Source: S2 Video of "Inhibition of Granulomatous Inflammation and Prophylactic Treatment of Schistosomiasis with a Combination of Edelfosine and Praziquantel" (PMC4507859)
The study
The authors test edelfosine, a synthetic ether lipid (alkylphospholipid), alone and combined with the standard drug praziquantel, on the blood fluke Schistosoma mansoni, in culture and in infected mice.

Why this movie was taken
It accompanies the culture test on schistosomula, the young larval stage made by mechanically removing the tails of cercariae and culturing them for 24 h at 37°C. Three conditions are filmed: untreated larvae (live control), larvae heat-killed at 56°C (dead control), and larvae treated with 20 µM edelfosine for 24 h. The clips appear to follow one another, with printed labels; the first frame reads "Live control" and the last "Edelfosine 20 µM". Images are greyscale transmitted light, with no fluorescent marker. Under the microscope the authors score body shape, granularity, the tegument (outer covering) and motility. No clock or scale bar is visible in the frames seen, and the frame interval is not stated.

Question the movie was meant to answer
How do the form and movement of edelfosine-treated larvae compare with those of the live and heat-killed controls?

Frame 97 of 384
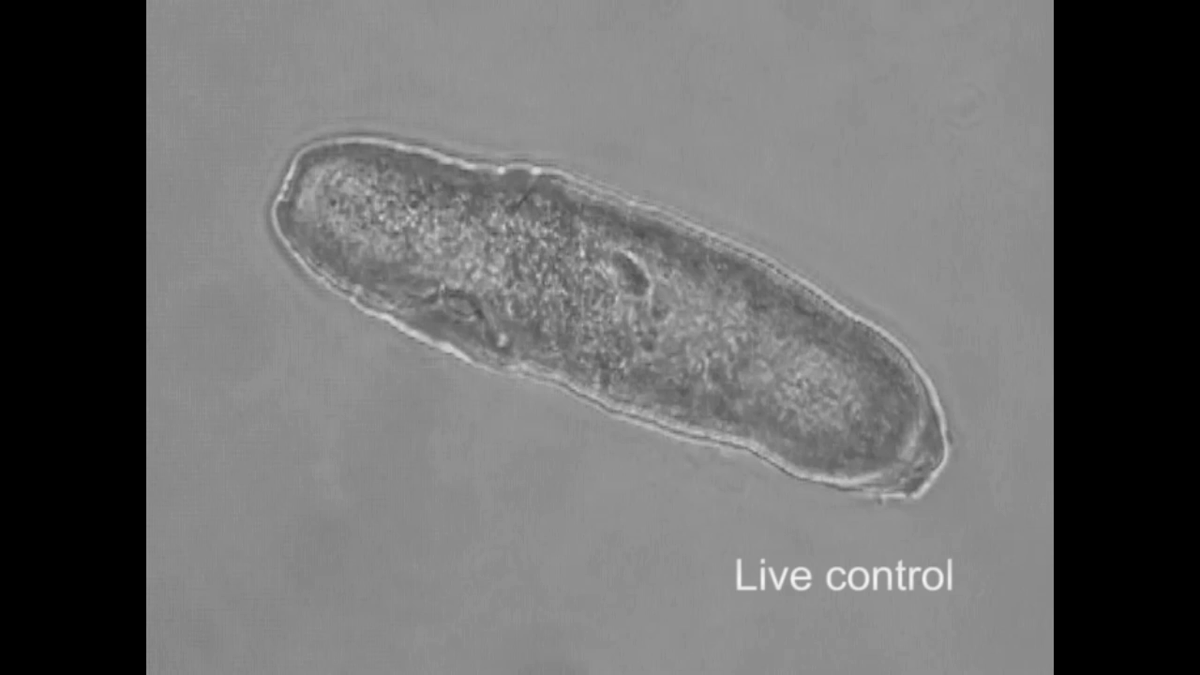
The animal is a schistosomulum, the larva that *Schistosoma mansoni* becomes once the cercaria loses its tail. Its covering, the tegument, is a living syncytium: one continuous cytoplasm, fed by cell bodies lying beneath the muscle. In work on other schistosomula, its outer surface is rebuilt within hours of transformation into a double bilayer that takes up nutrients and resists host immunity. Circular and longitudinal muscles below it squeeze and shorten the body against tissue and fluid that act as a soft skeleton, so the larva can stretch, contract and bend.

Edelfosine, a lipid analogue, inserts into membranes and triggers apoptosis in tumour cells, so the tegument is a plausible first point of contact here. The experiment asks whether treated larvae keep the form and movement of living ones or come to resemble heat-killed ones, whose proteins are denatured.

This untreated larva looks intact: the body is elongated, a thin unbroken tegument follows its edge without blebs, and the interior is translucent and finely granular. Shallow indentations along its sides probably reflect local muscle contraction. The small oval structure near mid-body could be part of the gut or the ventral sucker. A single frame cannot show motility, so viability rests here on form and the label.

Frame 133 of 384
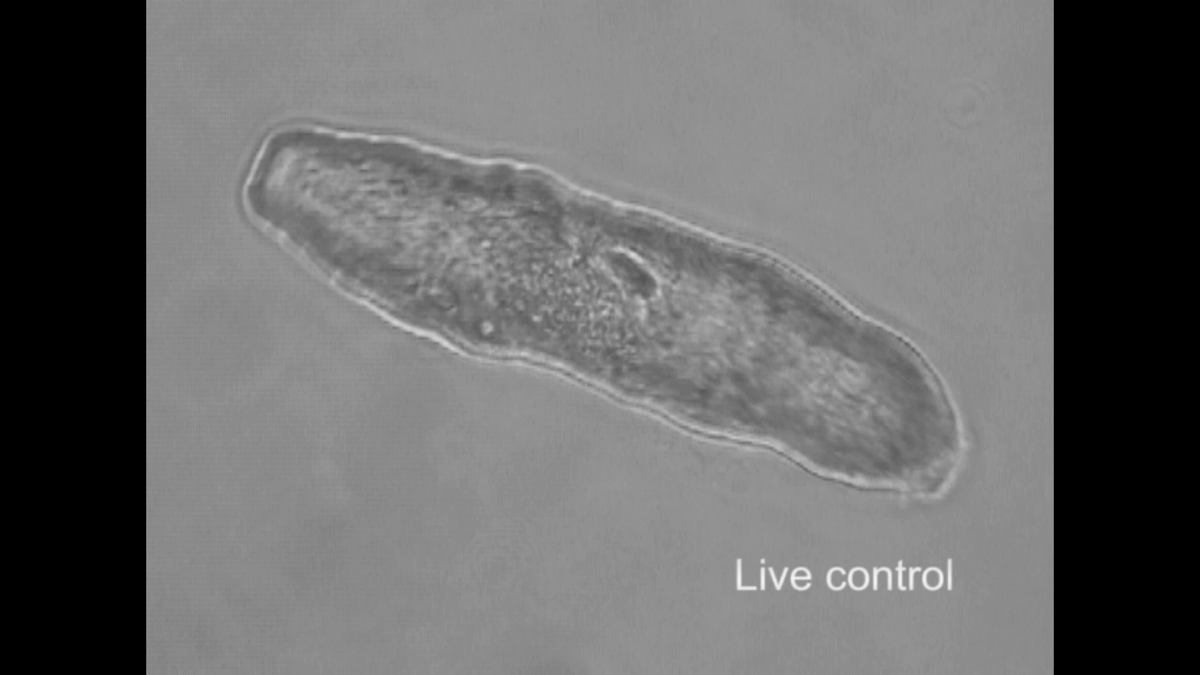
The untreated larva is moving: its body wall muscles are lengthening it, so its viability no longer rests on form and label alone. The body becomes about 6% longer and a few percent slimmer as both ends move away from a mid-body that stays almost in place, which is active extension and not drift. Circular muscle probably squeezes the body while longitudinal muscle relaxes, so the nearly incompressible tissue is pushed toward the ends.

Nearly all of the lengthening is seen in one early step. After it the two ends act differently: one stretches a little further, narrows and bends to the side, while the end with the small terminal stub draws back slightly, so overall length barely changes. Different stretches of the muscle wall are evidently under separate control. Tissue granules near both ends look smeared while mid-body granules stay sharp, which may reflect motion there but could also be video compression. The mid-body oval lengthens with the body, and one flank gains a shallow waist, probably a local contraction. The tegument follows these changes without visible blebs or breaks, as expected of a flexible, intact covering.

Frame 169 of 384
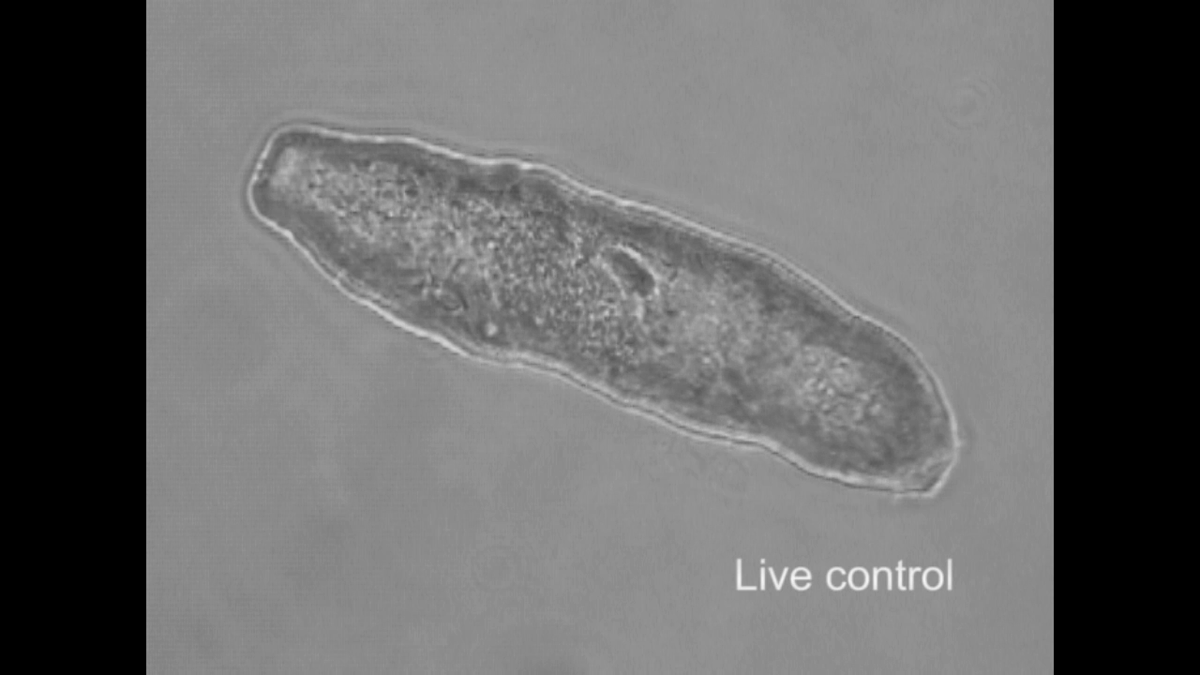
The larva reverses its stretch slightly: both ends draw back toward a mid-body that holds its place, so the body shortens by only about 1%, a small part of the 6% it had gained. Longitudinal muscle probably pulls the ends in as circular muscle relaxes, though passive recoil of the stretched body wall could do the same. Any matching thickening is too small to be sure of. Extension followed by partial shortening is what a working neuromuscular system would produce, and drift would not bring the two ends together.

The shortening appears in a single step at the end of the interval. The stillness before it is a held video image rather than a muscular pause, so the real timing and speed of both movements are unknown. Granules near both ends are now crisp, which shows no lasting loss of internal texture. The narrowed, sideways-bent end and the shallow waist persist, and the tegument shows no visible blebs or breaks.

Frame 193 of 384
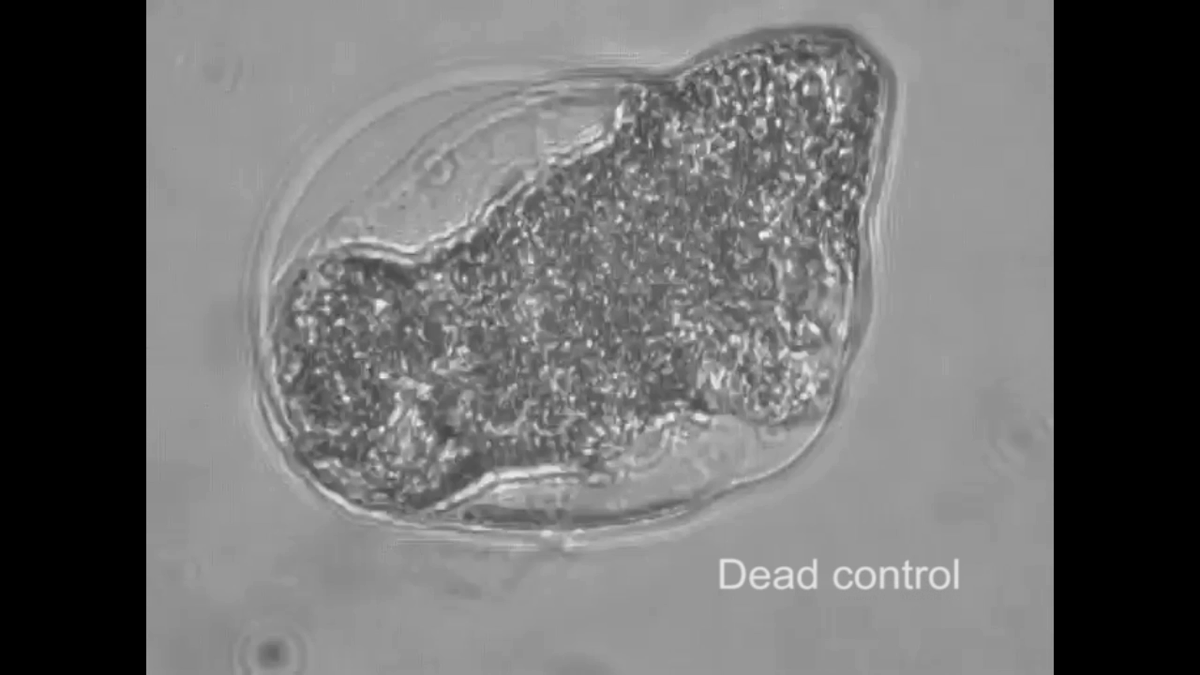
The clip has switched to a different animal, a heat-killed larva, so the contrast shows what death does to the body rather than a change in the first larva. Its outer covering has come away from the tissue, ballooning into two large clear blisters on opposite flanks, while the body beneath is shrunken in at those places and has lost its slender form.

At 56°C proteins denature and ion pumps should fail; water then probably enters and collects beneath the loosened surface. The blister wall could be the outer membranes alone or the whole tegument lifted off the muscle, and transmitted light cannot tell which. A sharp edge still bounds the tissue under each blister, so the body has not simply burst.

The interior is now densely granular and dark, probably because coagulated proteins and disrupted cells scatter more light, and the mid-body oval is no longer recognisable. Lack of movement cannot be judged from this one frame.

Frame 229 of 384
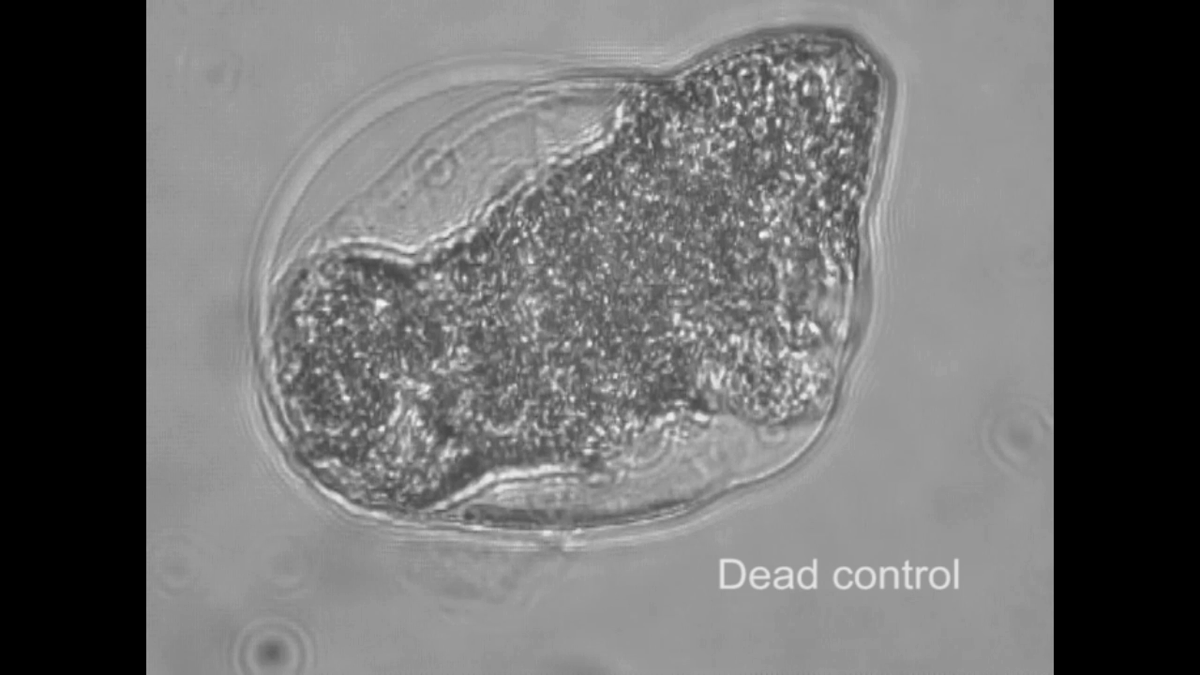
The heat-killed larva does not move: its outline, both blisters and the indented flanks beneath them keep the same shape and position, with none of the lengthening or shortening seen in the live animal. This fits muscle whose contractile proteins have been denatured at 56°C, although a clip of unknown duration could miss a rare twitch, and a held video image would also look still.

The blisters neither grow nor collapse, so swelling has probably reached a balance between water entry and the resistance of the stretched covering, or continues too slowly to register here. The small round body inside the larger blister also stays put, perhaps because it is stuck to the membrane.

The interior remains dark and densely granular. The granules resolve a little more finely than at the start of the clip, but this comes from the video encoding and is not a change in the tissue.

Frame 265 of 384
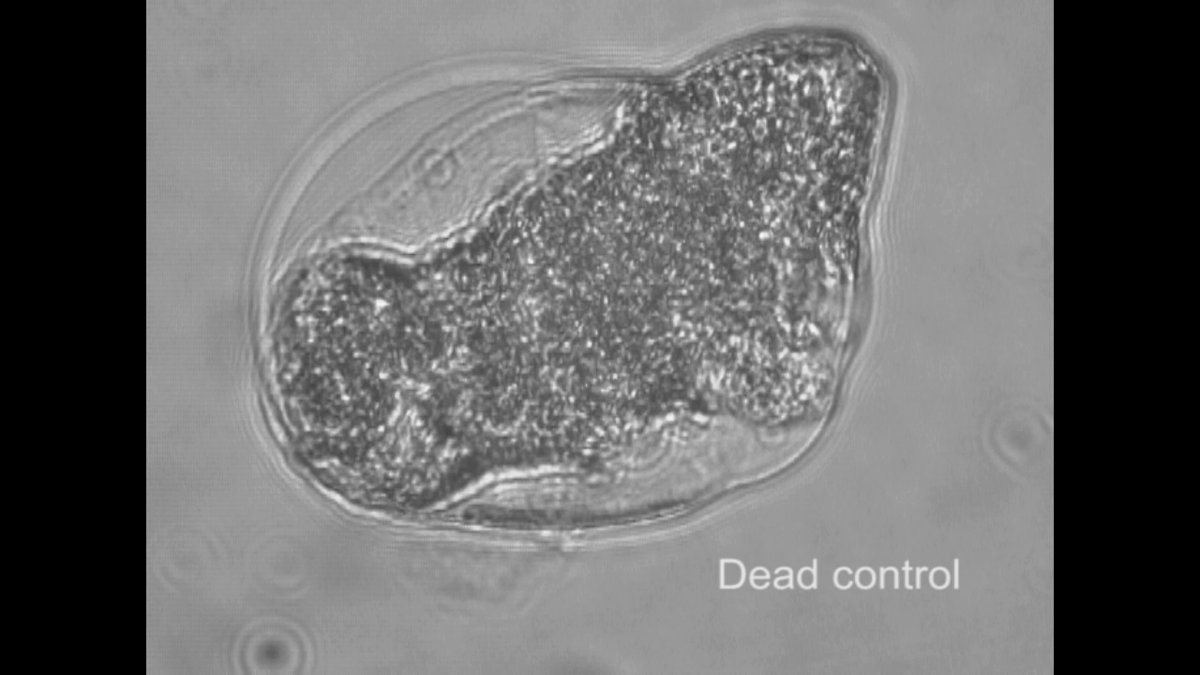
The heat-killed larva stays motionless, now over a longer stretch. Its ends, indented flanks and both blisters keep their positions, which strengthens the reading that the muscles no longer work. Faint particles in the surrounding medium seem to shift slightly while the body does not. If that shift is real, it argues against a held video image.

The stillness also extends inside the body: individual bright granules and their clusters near the broad end and along the flank keep essentially the same arrangement, with only flicker in their brightness. Granules in a fluid interior would be expected to jostle and drift, so these are probably trapped in heat-coagulated protein, although slow or very small movements would be missed. The blisters neither swell further nor leak visibly, so the detached covering still seems to hold its contents even though the animal is dead.

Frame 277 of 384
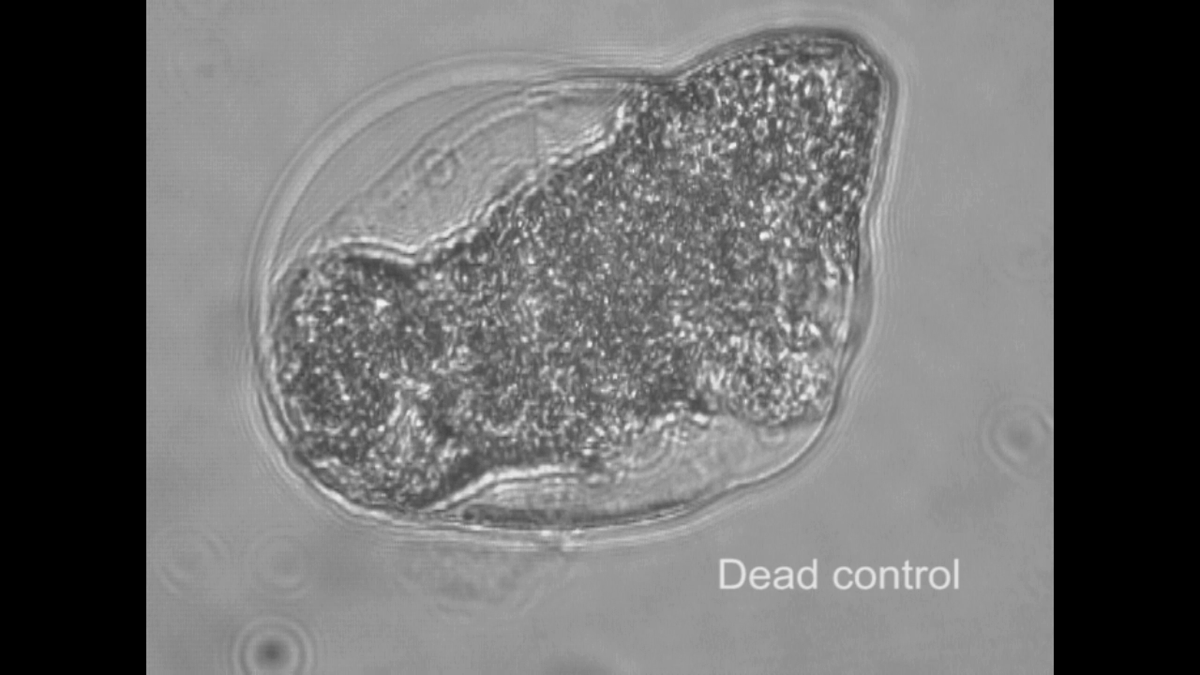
The heat-killed larva shows no contraction. Its outline, both blisters and the small body inside the larger one stay in place, and individual bright granules along the intact flank and at the broad end keep the same arrangement. That is consistent with coagulated tissue and muscle that can no longer contract, but this short interval adds little to the earlier stillness.

The pointed end and the flank beside it creep by roughly a tenth of a percent of body length, smoothly and without the two ends approaching or parting. This is probably passive settling of a dead body in the medium, and it is tens of times smaller than the live larva's stretch. It also shows that the image is not simply held, as does an out-of-focus speck that continues its slow drift while most others stay put.

The dead benchmark for the edelfosine larva is therefore a detached, blistered covering, a dark granular interior and no detectable contraction. Since form and motility can fail separately, the treated animal needs to be judged on each.

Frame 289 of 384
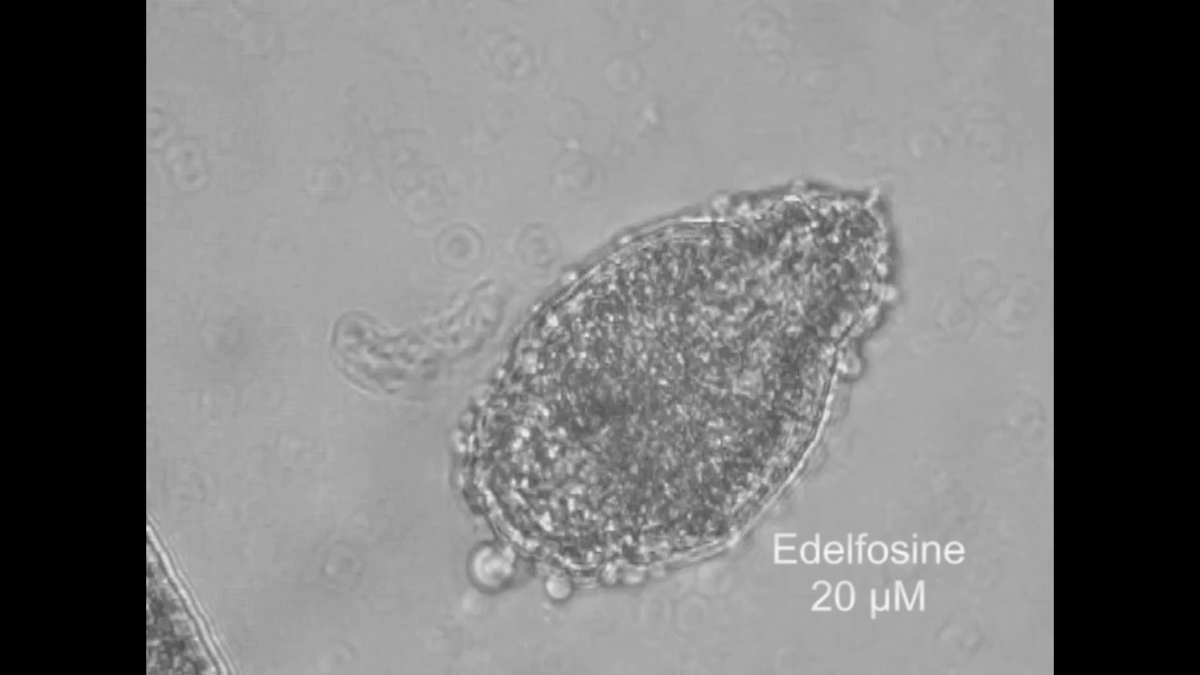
The clip has switched to an edelfosine-treated larva, whose covering is damaged differently from that of the heat-killed one. Many small blebs stud the surface, with larger round vesicles at the broad end and near the tapered end, instead of two wide blisters. Edelfosine probably inserts into the tegument's outer membranes and weakens them at many points, so small patches bulge or pinch off. Apoptosis-like blebbing or failed ion balance could look the same. A continuous contour still bounds much of the body beneath the blebs, so the covering has not lifted off wholesale.

The body is short and pear-shaped, possibly from sustained muscle contraction or swelling. The interior is dark and coarsely granular with no recognisable mid-body oval, closer to the dead control than the live one. The granular, curved fragment beside it could be shed tegument, but its origin is unseen. Motility cannot be judged from one frame.

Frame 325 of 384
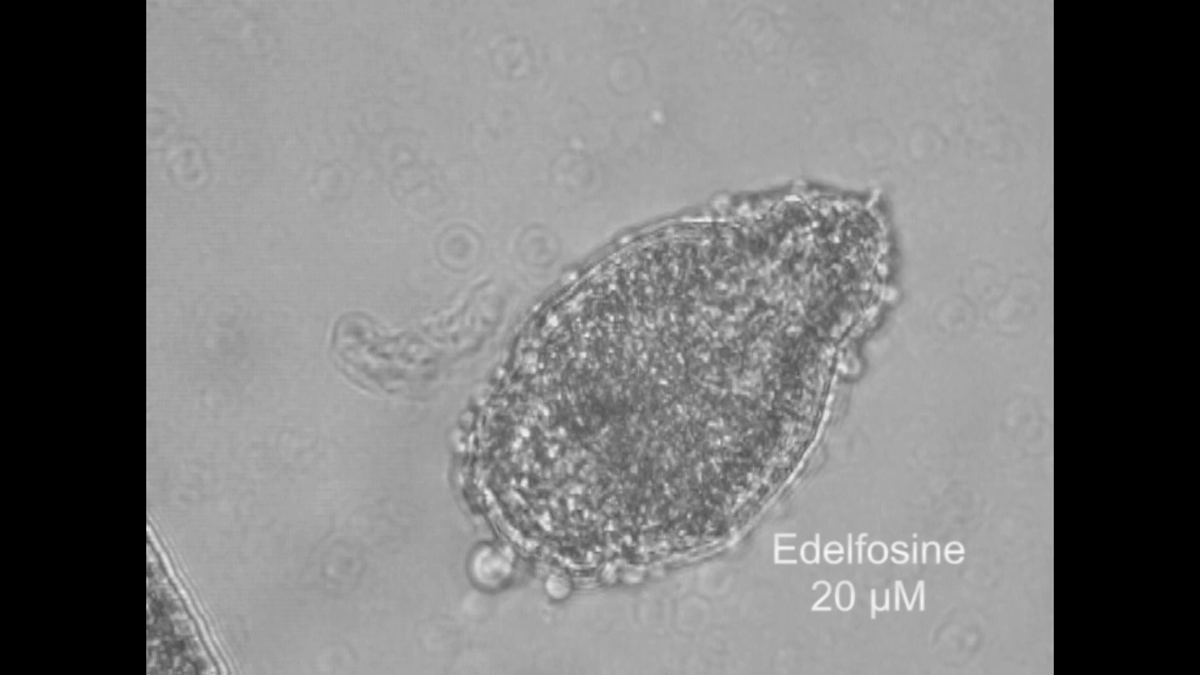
The edelfosine-treated larva shows no movement. Its pear-shaped outline, narrow end and broad end hold their positions, with none of the lengthening or shortening the live larva's muscles produced. A few specks in the medium creep steadily in one direction while the larva stays still, so this is not simply a held video image and the stillness belongs to the animal.

Edelfosine has probably disabled contraction, either by killing the muscle cells or by upsetting the membranes and ion balance that control them. Sustained contraction could also lock the body in this short shape, and a reversible paralysis or rare twitch cannot be excluded in a short clip.

The surface blebs and larger vesicles neither grow, detach nor burst, so most membrane damage probably arose earlier in the 24 h treatment. The brightest granule clusters also keep their arrangement, with no visible internal flow. In motility, as in granularity, this larva now resembles the dead control, although its covering failed in a different pattern.

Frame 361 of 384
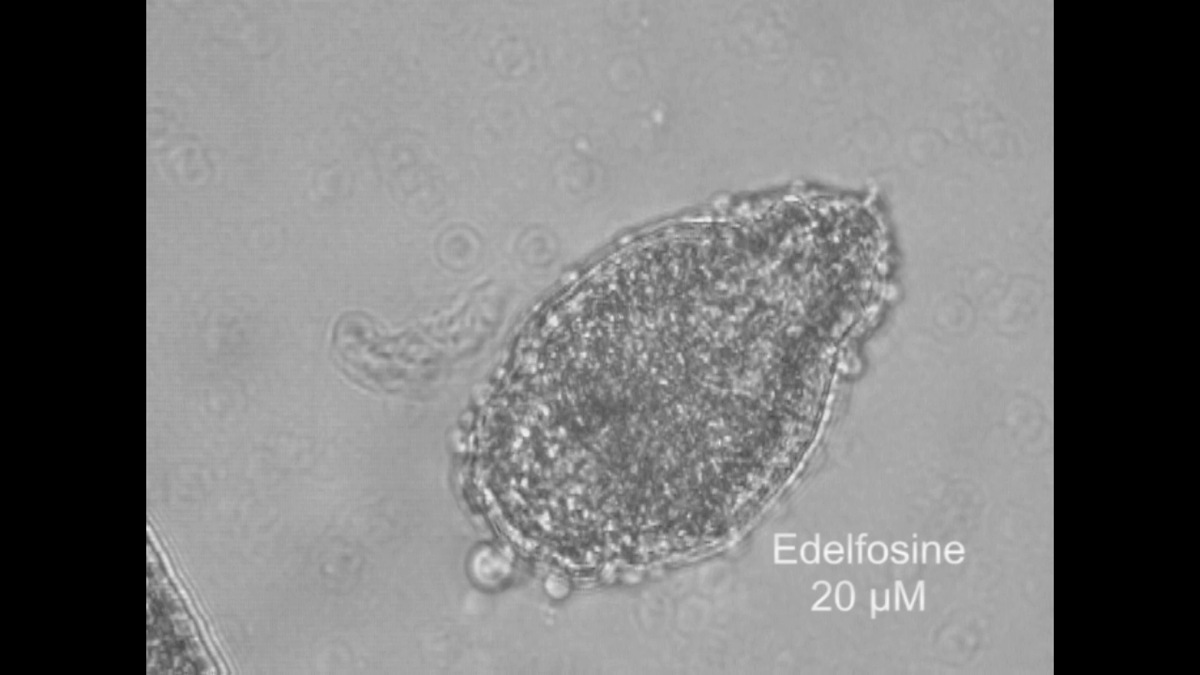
The edelfosine-treated larva still shows no contraction like the live control's: its narrow and broad ends keep nearly the same separation, and the surface blebs and larger vesicles stay attached at the same size. The narrow end as a whole, body wall and blebs included, shifts by about 0.3 to 0.4% of body length, and a small projection at its tip tilts very slightly as well. The shift is slow and smooth, and little larger than the passive creep of the heat-killed larva, so settling or slow swelling explains it at least as well as muscle; a trace of residual muscle tone cannot be excluded. Faint specks in the medium still shift a little, so the image is live.

The membrane damage seems to have reached a stable state, neither resealing nor progressing to rupture at a visible rate. The granules also keep their arrangement, as in the heat-killed larva, although here a packed or gelled cytoplasm is as plausible as coagulation.

Part of a second larva at the edge of the field is also dark, granular and motionless, but the short stretch of its covering in view is smooth and carries no blebs, so blebbing may be patchy or vary between treated larvae. Lasting immobility fits death, yet deep paralysis would look the same without a recovery test.

